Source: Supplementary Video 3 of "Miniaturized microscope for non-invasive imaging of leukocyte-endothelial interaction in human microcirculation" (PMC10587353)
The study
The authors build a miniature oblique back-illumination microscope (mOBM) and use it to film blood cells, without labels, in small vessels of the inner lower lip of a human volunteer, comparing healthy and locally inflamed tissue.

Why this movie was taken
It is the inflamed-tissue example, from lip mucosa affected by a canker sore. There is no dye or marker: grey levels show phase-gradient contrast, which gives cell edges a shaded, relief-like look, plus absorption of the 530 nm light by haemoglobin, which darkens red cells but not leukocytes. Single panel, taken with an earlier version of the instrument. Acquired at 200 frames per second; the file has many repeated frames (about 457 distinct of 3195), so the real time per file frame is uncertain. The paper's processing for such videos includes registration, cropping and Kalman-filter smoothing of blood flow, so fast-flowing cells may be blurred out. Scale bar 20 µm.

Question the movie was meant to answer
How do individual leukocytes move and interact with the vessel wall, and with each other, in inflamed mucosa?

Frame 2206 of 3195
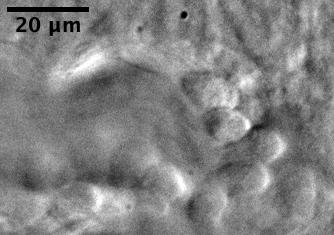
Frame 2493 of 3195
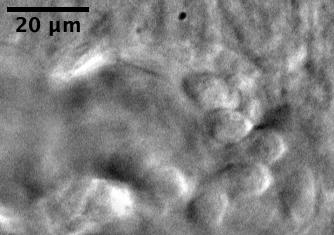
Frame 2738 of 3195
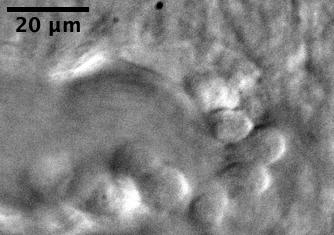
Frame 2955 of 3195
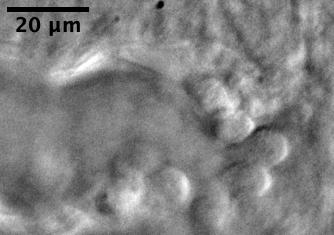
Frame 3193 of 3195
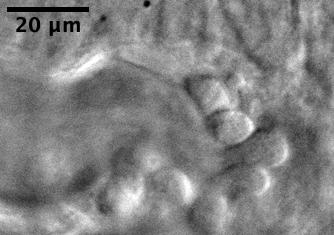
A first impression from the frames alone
A two-cell file shortens into one compact, single-looking leukocyte. Seen: around 2206-2372 the file is long, ridged and apparently made of two bodies, spanning roughly two cell diameters by the scale bar. By 2955-3193 one rounded body about 10 µm long remains, and no downstream release trace was noted. Inference: the follower may have slid beneath or over the leader, left the focal plane along the wall, begun to cross the wall, or slipped away unseen. Another reading is that this was always one elongated, ruffled cell that retracted its tail. Each reading gives a different account of how traffic jams resolve.

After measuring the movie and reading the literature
Trailing white cell slides into its leader's outline
In one inflamed human lip vessel, a second white blood cell caught up with the slower one ahead and their joint outline shrank to about one cell, probably because the two overlapped in the line of sight, although where the second cell ended up cannot be seen.

Where the second cell finally lies is not resolved: no focal stack exists, no cell re-emerges from the lower-margin files (0 of 2), and part of the follower's edge fades in place rather than moving. What is certain is the shortening. A leukocyte rolling slowly along the lower margin of an inflamed human lip vessel is caught up by a second, and rear-to-front length falls from about 27 µm (frames 2287-2347) to 18 µm (2527) and 9-11 µm after 2767. Drift is at most 0.5 px and sharpness does not fall steadily.

The late file began as two bodies. They enter separately, near frames 1780 and 1970, with a dark cleft between them, and profiles count two bright caps at 2257-2437. In rows 184-192 the follower's cap then travels inside the joint outline from x 85 to 111 px over 2449-2773, behind the leader's own front. The leader's dark rear stays trackable throughout, and the follower's rim forms a second arc outside it at 2701-2749. This favours overlap over tail retraction by one cell. Against it, lower down (rows 204-212) the follower's cap stops and fades from contrast 54 to 5, and the upper part also fades by 2845.

An earlier file on the same margin does the same: its upstream cap advances from x 133 to 161 in rows 184-192 while the lower part fades in place. So partial entry is seen in 2 of 2 files examined, but separate arrivals in only one. On the upper margin one pair overlaps and visibly separates again (1 of 1). A further upper-margin cell fades in place without a trail, and my sudden-loss measure barely registers it, so a late departure of the follower cannot be excluded.

At the end, two ridges 3 µm apart and a thin upstream line remain. They may belong to a hidden cell, to internal structure or to plasma. Over, under, out of focus or washed away is untested, as is any molecular cause. The claim covers this one vessel; the healthy movies have no comparable file in sampled frames.

The paper reports clusters and single-cell speeds and marks an overlapping pair in Fig 2b, but not this event. Of the other papers opened, the nearest is on secondary neutrophil adhesion in vitro. I judge this a real, ordinary overlap, useful mainly as a caution for counting cells in label-free movies.

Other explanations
1) After partial overlap the follower leaves the focal plane or is washed away (about 25%). For: its caps fade; an upper-margin cell fades in place at 1219-1243 without a trail, so lack of a trail proves little. Against: for about 300-450 frames its edge and upper cap moved steadily into the leader, and no abrupt change is measured in the file box. It cannot be excluded for the last step, 2773-2845.
2) One elongated, ruffled cell retracting its tail (about 12%). For: parallel oblique ridges at 2431-2527; a cap fading in place would fit a fold flattening. For the early file separate arrivals were not seen, as both caps are present in frame 1. Against, late file only: two arrivals about 190 frames apart, two relief pairs with a cleft, and 27 µm length, large for one leukocyte (inference).
3) Follower begins to cross the wall (about 5%). No breach or body outside the vessel seen; not testable in one plane.
4) Focus or registration artefact (about 3%). Drift 0.5 px or less and steady sharpness.
The dim disc above the final body is not the displaced follower: it is visible from about 1651-1801.

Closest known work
Nearest: PMC10587353 (source, opened): clusters and a marked overlapping pair in this same movie. Left as new: only the step-by-step account of a follower's outline being lost in its leader's.
PMC10407253 (opened, passages): primary adhered neutrophils promote adhesion of secondary ones, in vitro; same theme of a second cell joining a first, but no outline merging and no human in vivo view.
PMC4928115 (opened, passages): side-view chamber for single rolling mouse neutrophils; tethers, and why depth is lost in planar views.
PMC6828708 (opened, passages): flow disturbance and platelet capture downstream of adherent neutrophils; a different cell is captured.
PMC6164176 (opened, passages): counts of rolling and adhered leukocytes in human sepsis.
PMC10503216, PMC8437435 (search openings only): diapedesis hotspots.
Nine searches returned no paper on rolling leukocytes overtaking or stacking in human vessels; title and abstract searches can miss it.

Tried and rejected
Drift, defocus and splice checks negative. Dim upper disc as the lost follower: present earlier. Cap leaving downstream: none seen, but a check shows departures leave no trail. Automatic tracking of the follower's front stuck on static structure, so cap positions come from peak lists. Rows 176-184 are not used for the follower: the leader's own shoulder at x about 99-101 is there before it arrives. Summed brightness as cell number: dominated by flow. Upstream line as second outline: the profile gave 17-35 at several earlier times, not specific. Gradual-versus-sudden test by box difference: the control box where a cell really vanished peaked at only 11.3, within the file-box range, so this test has little power to exclude a departure.

